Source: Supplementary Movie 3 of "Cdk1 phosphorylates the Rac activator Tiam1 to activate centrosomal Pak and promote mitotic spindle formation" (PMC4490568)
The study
The authors study how centrosome separation and spindle assembly are regulated in mitosis in cultured MDCK II (dog kidney) cells, testing the Rac activator Tiam1 and the kinases Pak1 and Pak2, partly by depleting them with siRNA.

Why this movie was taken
It is one of a set comparing cells given non-targeting, Pak1, Pak2 or Tiam1 siRNA. Here cells were transfected with Pak2#1 siRNA for 2 days, then treated with 25 µM monastrol, an intermediate dose of an inhibitor of Eg5, a microtubule motor needed for centrosome separation. Cells express α-tubulin-RFP (microtubules) and histone-2B-GFP (chromatin). Left panel: α-tubulin; middle: histone 2B; right: merge, with tubulin shown green and histone blue. Time-lapse confocal imaging, 40x water lens, one frame every 5 min; 45 frames. The printed clock (hours:minutes) runs from -01:45 to 01:55; what time zero marks is not stated for the movie. No scale bar. Neighbouring cells are also in view.

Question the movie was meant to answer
How do the chromosomes and microtubules of a Pak2-siRNA cell behave over time in monastrol, and what mitotic stage, if any, does it reach?

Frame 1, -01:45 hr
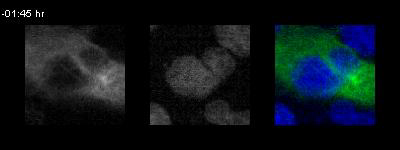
The central cell is still in interphase, before any visible commitment to mitosis. Its histone 2B is spread evenly, with no condensed threads, through a nucleus that a deep cleft divides into a large and a small lobe; the signal drops in the cleft but continues between the lobes beyond it. α-tubulin is kept out of both lobes, so the envelope is probably intact. Microtubules fill the cytoplasm as a diffuse array, line the cleft and converge on one bright focus beside the nucleus. This is probably a centrosomal organising centre, though one focus could hide two close centrosomes.

Normally, a cell entering mitosis separates its duplicated centrosomes. Eg5, a four-headed kinesin, crosslinks antiparallel microtubules and slides them apart, pushing the centrosomes toward opposite poles against inward-directed forces. Chromosomes then attach to both poles and align, which satisfies the spindle checkpoint and permits anaphase.

Monastrol weakens Eg5. In other cells, strong inhibition leaves a monopolar spindle ringed by chromosomes and a checkpoint arrest. At this intermediate dose the outcome should depend on the remaining balance of forces, making it a sensitive test of whether Pak2 normally helps or opposes separation. If Pak2 opposes it, its depletion could allow a bipolar spindle and anaphase; otherwise the cell may stay monopolar.

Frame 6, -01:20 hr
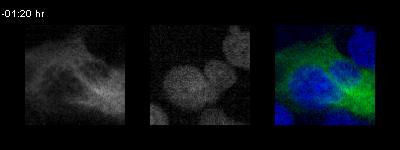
The central cell stays in interphase, or at the latest in G2, through these 25 minutes. Its histone 2B remains evenly spread through both nuclear lobes with no condensed threads, and α-tubulin is still largely excluded, so neither chromosome condensation nor envelope breakdown is evident. The nucleus's edge against tubulin looks softer now, but this varies from frame to frame and does not show that the envelope is opening.

The microtubule focus beside the nucleus fades at -01:30, returns at -01:25 and is weak again now. That is more likely the organising centre moving in and out of the optical section than microtubules being lost and rebuilt. Whenever it is visible it is a single focus, so no centrosome separation can be seen.

This says little yet about Pak2 or monastrol: in other cells Eg5-driven separation begins only in late G2 or early prophase (PMC7262599), and Eg5 inhibition leaves the interphase microtubule array largely intact, as seen here.

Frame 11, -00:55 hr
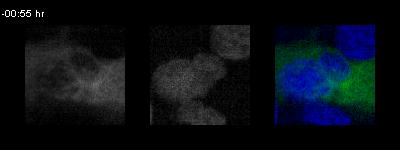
The central cell is still in interphase or G2, with no sign of mitotic entry over these 25 minutes. Its histone 2B stays evenly spread without condensed threads. At -01:05 α-tubulin outlines the large nuclear lobe as a sharp dark area edged by microtubules, which fits an intact envelope and shows that the softer edge noted earlier was not the start of breakdown.

The organising centre beside the nucleus is clear from -01:15 to -01:05, with microtubules running from it along the nuclear surface and into the cleft between the lobes. It is a single focus until -01:00. At -00:55 it is weaker, and a second faint tubulin concentration of similar contrast appears beside it at the cleft. This could be a second centrosome just resolved from the first or a crossing of microtubules, and one dim frame cannot separate these. α-tubulin dims across the cytoplasm too, so a focus shift is more likely than microtubule loss; the fainter tubulin exclusion from the large lobe probably has the same cause.

Pak2 depletion with partial Eg5 inhibition therefore leaves the interphase array standing, and its effect on centrosome separation remains untested here.

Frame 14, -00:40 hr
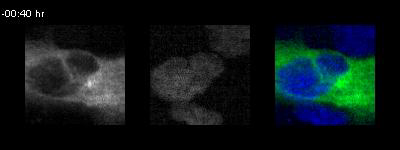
The cell has still not entered mitosis, but its perinuclear microtubules are now easier to resolve and include a second focus. Histone 2B stays even and unthreaded, and by -00:40 α-tubulin is sharply excluded from both nuclear lobes. This argues for an intact envelope and confirms that the weak exclusion at -00:55 was a focus effect.

At -00:50 the second tubulin concentration is clear in the cleft between the lobes. It is dimmer than the main focus but stands out as well from its darker surroundings, and it holds the same position relative to the main focus as at -00:55. By -00:45 microtubule bundles cross there, and by -00:40 only the main focus stands out, with a bundle still lining the cleft. A second centrosome moving in and out of the optical section fits this repeated position; microtubules converging in the groove would look similar. The two keep a constant spacing while both are visible, so no active separation is shown yet.

Histone 2B continues across the nucleus beneath that bundle, as expected if microtubules run in a fold of one indented nucleus. The brighter tubulin throughout the cytoplasm probably reflects focus rather than new polymer.

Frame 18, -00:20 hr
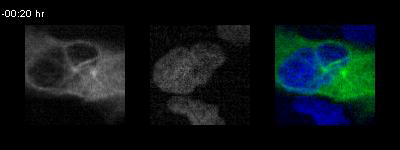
The cell remains in late G2 or the first steps of prophase, and it now shows two microtubule foci at the nucleus. From -00:25 a compact tubulin focus lies at the base of the cleft, standing out from its surroundings at least as strongly as the main one, and by -00:20 several bundles meet at it, including a thick one along the smaller lobe's edge. Histone 2B spans the region beneath, so these microtubules run in a groove of one lobed nucleus.

The main focus blurs at -00:35 and then returns, so it persists as an organising centre. The second focus reappears on the same side of it as the concentration seen at -00:50, and is now probably a second centrosome on the nuclear surface, although no centrosome marker confirms this. The two lie about a quarter further apart than at -00:50, a first hint of separation despite monastrol, but their spacing does not change between -00:25 and -00:20, and the cleft bundle could account for part of the difference.

Tubulin is still excluded from both lobes, so the envelope is probably intact. Histone 2B looks slightly grainier, but no condensed threads are resolved, so prophase is not established.

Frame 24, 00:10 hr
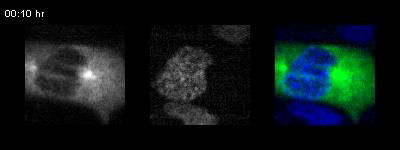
The cell has entered prophase and separated its centrosomes despite monastrol. The focus in the cleft brightens into a compact aster by -00:15, already about a quarter further from the main focus than at -00:20. It then moves across the nuclear surface, slowly until -00:05 and faster afterward. By 00:10 the two lie on opposite sides of the nucleus, nearly three times as far apart as at -00:20. In other cells, too, separation before breakdown often proceeds with one centrosome doing most of the moving, over about 30 minutes (PMC7262599).

Histone 2B turns coarse and clumpy, most clearly from about 00:00, as chromosomes condense. α-tubulin remains largely excluded, so the envelope is probably still mostly intact. The nuclear cleft shifts with the moving aster, leaving a tubulin-lined groove between the poles by 00:10, which suggests that microtubules indent a single nucleus. The main aster also brightens at 00:10, consistent with mitotic centrosome maturation.

Residual Eg5, or dynein on the envelope, could drive this movement. It fits Pak2 opposing separation: the study's companion control-siRNA cell, in the same drug, shows only one focus up to envelope breakdown. One cell of each kind does not prove it. Bipolar attachment remains untested.

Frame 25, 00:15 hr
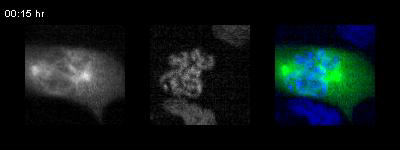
The nuclear envelope has broken down within these 5 minutes, taking the cell into prometaphase with its two centrosomes already on opposite sides of the chromosomes. The dark, tubulin-free nucleus is gone: α-tubulin now fills the nuclear region, and microtubule bundles run from the brighter aster in among the chromatin. Histone 2B has resolved from coarse grains into thick, looped clumps with gaps between them, so condensation has advanced sharply, while neighbouring nuclei stay smooth.

With the envelope gone, microtubules can reach kinetochores. Tubulin dims in the cytoplasm beyond the brighter aster, probably as dimer moves into the former nuclear space and polymer is redirected into the spindle.

The asters sit slightly closer together than at 00:10, too small a change to call collapse. It matters, though, because envelope-based dynein can no longer hold them apart, so Eg5's remaining activity now probably counts more. The chromosomes lie between the poles rather than ringing a single one, but are not aligned, and bipolar attachment is unproven.

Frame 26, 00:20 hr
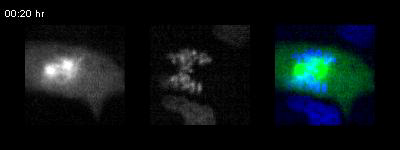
The spindle has shortened sharply in the 5 minutes after envelope breakdown, but the cell keeps two poles. Both asters move inward to roughly a third of their 00:15 spacing, so the slight approach I declined to call collapse was probably its beginning. With the envelope gone, inward forces, probably from kinesin-14 and dynein drawing minus ends together, seem to outweigh the Eg5 activity that monastrol leaves. Some shortening is also usual in early prometaphase, and a tilted spindle would look shorter in one optical section.

α-tubulin concentrates in two intense poles and the short span between them while the cytoplasm dims, as expected when interphase polymer is rebuilt into a spindle.

The chromosomes form two ragged masses flanking the pole-to-pole axis, joined by a thin bridge between the poles. This is not anaphase, because the masses lie beside the axis rather than at its ends. It fits a prometaphase ring around the spindle, cut in section. Whether the poles hold apart or merge is the next test.

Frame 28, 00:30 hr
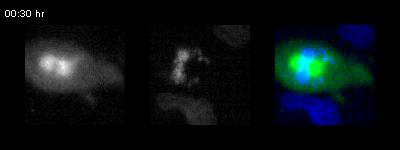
The spindle holds its two poles and starts to align the chromosomes between them, so the shortening at 00:20 has not gone on to monopolar collapse. Pole spacing changes little over these 10 minutes, which suggests that the remaining outward forces, perhaps residual Eg5, Kif15 or tension-bearing kinetochore fibres, now balance the inward pull.

Histone 2B gathers from the two flanking masses into a compact bar across the spindle, and the thin bridge of 00:20 becomes part of its thickest region. The bar stays roughly perpendicular to the pole-to-pole axis as that axis turns, so many chromosomes are probably attached to both poles. This is late prometaphase: chromosomes beside the first pole clear by 00:30, but others still curve around the pole nearer the cell's tapered end. Those probably lack proper bipolar attachment and should keep the checkpoint active.

The cell body also rounds while its side protrusion thins, as expected when mitotic cells loosen their adhesions and stiffen their cortex.

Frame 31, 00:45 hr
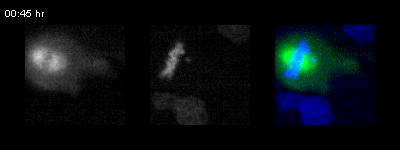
The cell is nearly at metaphase: almost all its chromosomes have congressed to one plate across a short bipolar spindle. At 00:35 a cluster and a small fragment still lie around the pole nearer the tapered end. By 00:45 histone 2B forms a narrow, straight bar between the poles, with one small piece left just off it on that same side.

The latecomers were probably carried plateward by kinetochore motors such as CENP-E, or by biorientation after Aurora B released faulty attachments. The remaining piece, if an unaligned chromosome, could keep the checkpoint active. No separation of chromatids is visible.

At 00:35 curved microtubule bundles join the poles around a darker centre, and the spindle is at most slightly longer than at 00:30, with no continued elongation after that. The poles therefore hold apart under monastrol at a nearly constant short spacing, consistent with balanced forces. Spindle tubulin looks dimmer and blurrier from 00:40, more likely from focus than disassembly, since the plate stays ordered.

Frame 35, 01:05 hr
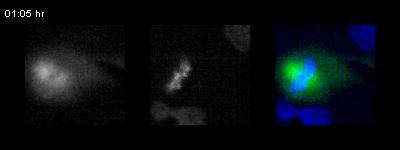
The cell completes chromosome alignment and holds in metaphase, without anaphase by 01:05. The small histone 2B piece beside the plate at 00:45 appears only as a faint projection from the plate's end at 00:50, and by 00:55 no separate piece is visible. It probably congressed, although a chromosome outside this optical section would be missed.

The plate stays a single bar between two poles whose spacing barely changes, so the forces on the spindle appear balanced despite monastrol. α-tubulin dims sharply at 01:00 and partly recovers at 01:05 with the plate intact, which fits focus drift better than spindle disassembly.

About 50 minutes after envelope breakdown, the sister chromatids remain together. One or more kinetochores may still lack stable attachment or tension, keeping the checkpoint on, or APC/C may have begun degrading securin and cyclin B but not far enough to release separase. A lasting arrest cannot yet be distinguished from an ordinary metaphase pause.

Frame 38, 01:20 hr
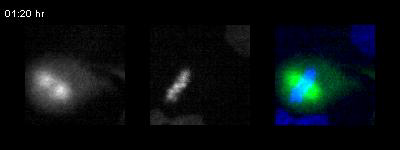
The cell stays in metaphase through these 15 minutes, now about 65 minutes after envelope breakdown. Histone 2B remains one compact plate, with no paired masses moving apart and no resolved straggler, so cohesin probably still holds the sister chromatids together. The plate bends slightly at 01:15 and straightens by 01:20, more like small chromosome movements or tilt than loss of alignment.

The two poles keep their spacing on either side of the plate. By 01:20 α-tubulin is bright at both, including the one nearer the tapered end that had looked weak, which supports focus rather than disassembly as the cause of the earlier dimming. The spindle is therefore stably bipolar under monastrol, probably because kinetochore fibres and Kif15 help residual Eg5 resist inward pull, as they can in other cells with stable kinetochore microtubules (PMC4900577).

Visible alignment does not prove full attachment: weak tension in this short spindle, or a chromosome out of section, could keep the checkpoint active. The study's companion Pak1- and Tiam1-siRNA cells, in the same drug, reach anaphase about 45 minutes after breakdown, so this wait is already longer. With one cell per condition, that is not evidence of a Pak2 effect.

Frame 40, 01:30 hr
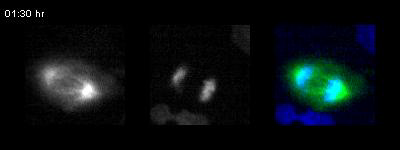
The cell satisfies its checkpoint and enters anaphase, about 70 to 75 minutes after envelope breakdown, so the metaphase wait was a pause rather than a lasting arrest. Histone 2B is still one tight plate at 01:25, but by 01:30 it forms two parallel masses with no visible bridge or laggard. APC/C has presumably driven securin and cyclin B destruction, freeing separase to cut cohesin.

Both parts of anaphase are already under way. Each chromatid mass lies close to its pole, as kinetochore fibres shorten, and the poles are about twice as far apart as at 01:25. That elongation under monastrol probably comes from cortical dynein pulling on astral microtubules and from midzone sliding by residual Eg5 or other kinesins. Fainter microtubules span the gap between the masses, and the cell lengthens along the spindle axis.

One mass looks smaller and dimmer, as does its pole, so tilt is likelier than unequal segregation. Bipolar attachment is now well supported; cytokinesis has not visibly begun.

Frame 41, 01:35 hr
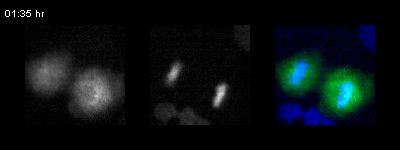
The cell divides its cytoplasm within these 5 minutes, going from anaphase with no visible furrow to two rounded daughters. α-tubulin now fills two separate bodies with a dark cleft between them, each holding one chromatin mass. The furrow has therefore ingressed almost fully, at least in this section. In animal cells, centralspindlin and Ect2 at the spindle midzone activate RhoA, which drives the actomyosin ring; neither is labelled here. No midbody bridge is resolved, but one may lie out of focus, so abscission cannot be claimed.

The chromatin masses move about 1.6 times as far apart, showing that segregation continued under monastrol. Both remain compact parallel bars, so decondensation has not visibly begun. Their lengths are similar, but one still shows about a third less histone 2B signal in this section; tilt remains the likelier reason, and unequal segregation is not excluded yet.

The bright poles and midzone fibres give way to diffuse tubulin. Spindle disassembly as Cdk1 activity falls probably contributes, but a focus shift could hide remaining microtubules. This Pak2-siRNA cell thus reaches late anaphase or early telophase with cytokinesis.

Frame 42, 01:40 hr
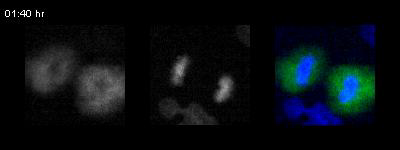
The two daughters move into telophase and begin rebuilding their nuclei. α-tubulin, which overlapped the chromatin at 01:35, now leaves a dark area over each chromatin mass. That fits nuclear envelopes re-forming around the chromosomes, as BAF and lamins are recruited once Cdk1 activity falls and phosphatases take over. Compact chromatin can exclude tubulin by itself, and no envelope marker is present, so resealing is only probable.

Histone 2B is dimmer in both masses, which cover about half as much area again, and one is now bent and lobed rather than a straight bar. Neighbouring interphase nuclei do not dim, so early decondensation probably contributes, although rotation may add to the larger outlines. Both masses remain far denser than those neighbours. Their total histone 2B signals are now closer, which supports tilt over unequal segregation.

The masses stop moving apart and sit marginally closer, so segregation has probably ended. The dark cleft between the daughters persists, supporting completed furrowing, although no midbody is resolved. Tubulin stays diffuse, without bright poles or a recovered interphase array.

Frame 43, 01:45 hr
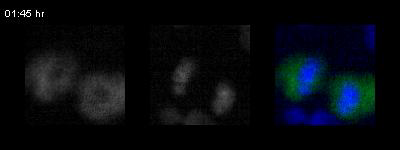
The daughters continue through telophase, with their chromatin probably starting to loosen into nuclei. Histone 2B in both masses is broader and dimmer than at 01:40. The mass that was bent and lobed is now a fuller oval, while its sister has become uneven, with a smaller lobe at one end. As Cdk1 and Aurora B activity falls, chromosomes decondense and the re-forming envelope imports protein and swells, which would round the masses this way. Neighbouring interphase nuclei dim by about a fifth, so focus drift explains part of the lost brightness, but the daughters' chromatin loses about half. That and the change in shape support real decondensation.

α-tubulin still leaves a faint dark area over the chromatin, weaker than before, so envelope resealing remains only probable. The sister masses keep nearly the same spacing and the cleft between the daughters persists, with no sign of furrow regression. Tubulin is dim and diffuse, so neither a midbody nor a rebuilt interphase array can be resolved.

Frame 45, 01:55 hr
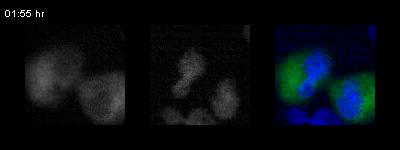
The daughters' nuclei are re-forming as they leave telophase, so this Pak2-siRNA cell has completed chromosome segregation under monastrol. Histone 2B expands by more than half in area in both daughters and loses contrast with neighbouring nuclei. Those neighbours do not swell likewise, so defocus alone is unlikely, and decondensation with nuclear import is well supported. The sisters' total histone 2B signals now agree within about a tenth, which argues against grossly unequal segregation. One nucleus becomes a broad oval; its sister has a large lobe joined by a neck to a smaller one. The envelope may have re-formed around unevenly packed chromosomes, but the lobe stays connected, so this is neither a separate micronucleus nor proof of missegregation.

α-tubulin brightens at 01:50 and partly fades by 01:55, probably through focus, yet it stays concentrated on each nucleus's side away from its sister. The inherited centrosome may be rebuilding the interphase array there, although no aster is resolved. The daughters remain distinct and closely apposed, with abscission unproven. The study's companion control-siRNA cell stays monopolar in this drug for over seven hours, so the bipolar division fits loss of Pak2, but one cell of each kind cannot prove it.

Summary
Spindle assembly depends on outward forces, including Eg5 sliding, outweighing or balancing inward ones. From -01:45 to about -00:20 this cell is in interphase or G2, with even chromatin and a tubulin-excluding, lobed nucleus. A second microtubule focus first appears in the nuclear cleft at about -00:55 to -00:45, returns at -00:25 and is a clear aster by -00:15. From then to 00:10 it moves to the opposite side of the nucleus, nearly tripling its distance from the first, as chromosomes condense. The centrosomes therefore separate in prophase despite monastrol.

The envelope breaks down by 00:15. By 00:20 the poles draw in to about a third of their spacing but do not merge, and inward and outward forces then seem balanced. Chromosomes gather between the poles by 00:30 and form a plate by 00:45 to 00:55. The plate holds until 01:25. Anaphase is visible at 01:30, with chromatids near the poles and the spindle elongating, and the furrow is deep by 01:35. Chromatin then broadens, and by 01:55 two daughter nuclei are probably re-forming.

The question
This movie clearly answers what this cell does: it separates its centrosomes (-00:20 to 00:10), keeps a short bipolar spindle (00:20 to 01:25), aligns its chromosomes, enters anaphase (01:30), furrows (01:35) and reaches telophase, probably with early nuclear re-formation (01:40 to 01:55). It does not arrest as a monopolar cell. Envelope breakdown to anaphase takes about 70 to 75 minutes. Abscission is not shown.

The study's companion movies put this in context. In the same dose of monastrol, the control-siRNA cell shows one microtubule focus before breakdown, then a monopolar spindle ringed by chromosomes from about 00:10 until its movie ends at 07:30. The Pak1- and Tiam1-siRNA cells, like this one, separate their centrosomes, align and divide. The contrast fits Tiam1, Pak1 and Pak2 opposing centrosome separation, so that losing any of them lets weakened Eg5 suffice. It does not prove it: there is one chosen cell per condition, and some control cells may divide at this dose. More cells, a second siRNA and rescue with resistant Pak2 would be needed.

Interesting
1. The poles separate widely before envelope breakdown, then the spindle shortens sharply (00:15 to 00:20). The Pak1- and Tiam1-siRNA cells also shorten after breakdown, so this is not special to Pak2 loss. Prophase separation may rely on residual Eg5 with dynein and kinesin-1, which act together in other cells (PMC2850381), with later spacing held by kinetochore fibres and Kif15 (PMC4900577). The shortening is fairly certain, though tilt may exaggerate it; the mechanism is a guess. Test with 3D pole tracking, BICD2 or Kif15 depletion, and monastrol added only after breakdown.

2. A microtubule-lined groove in the nucleus shifts with the moving aster (-00:20 to 00:10). Centrosome-linked envelope invaginations are known at the start of mitosis in other cells (PMC10791920), but this nucleus was already cleft in interphase, so the groove could guide the centrosome rather than result from it. Confidence is moderate that they are associated, low for guidance. Test with lamin and centrin markers in 3D, plus dynein or LINC-complex disruption.

3. This cell takes about 75 minutes from breakdown to anaphase, against about 45 in the Pak1- and Tiam1-siRNA cells. Late chromosomes around one pole or weak tension in the short spindle may hold the checkpoint longer. The times are certain to 5 minutes; a Pak2-specific delay is a guess. Test by timing many cells with Mad2 and kinetochore markers, with and without monastrol.

4. One daughter nucleus has a lobe on a neck (01:55). The sisters' total histone 2B signals end up within about a tenth of each other and no laggard was seen, so gross missegregation is unlikely. The mother nucleus was lobed and a neighbouring interphase nucleus is dumbbell-shaped, so such shapes may be common here. The shape is fairly certain, its cause uncertain. Test with longer imaging, kinetochore and lamin markers, and chromosome counts against controls.

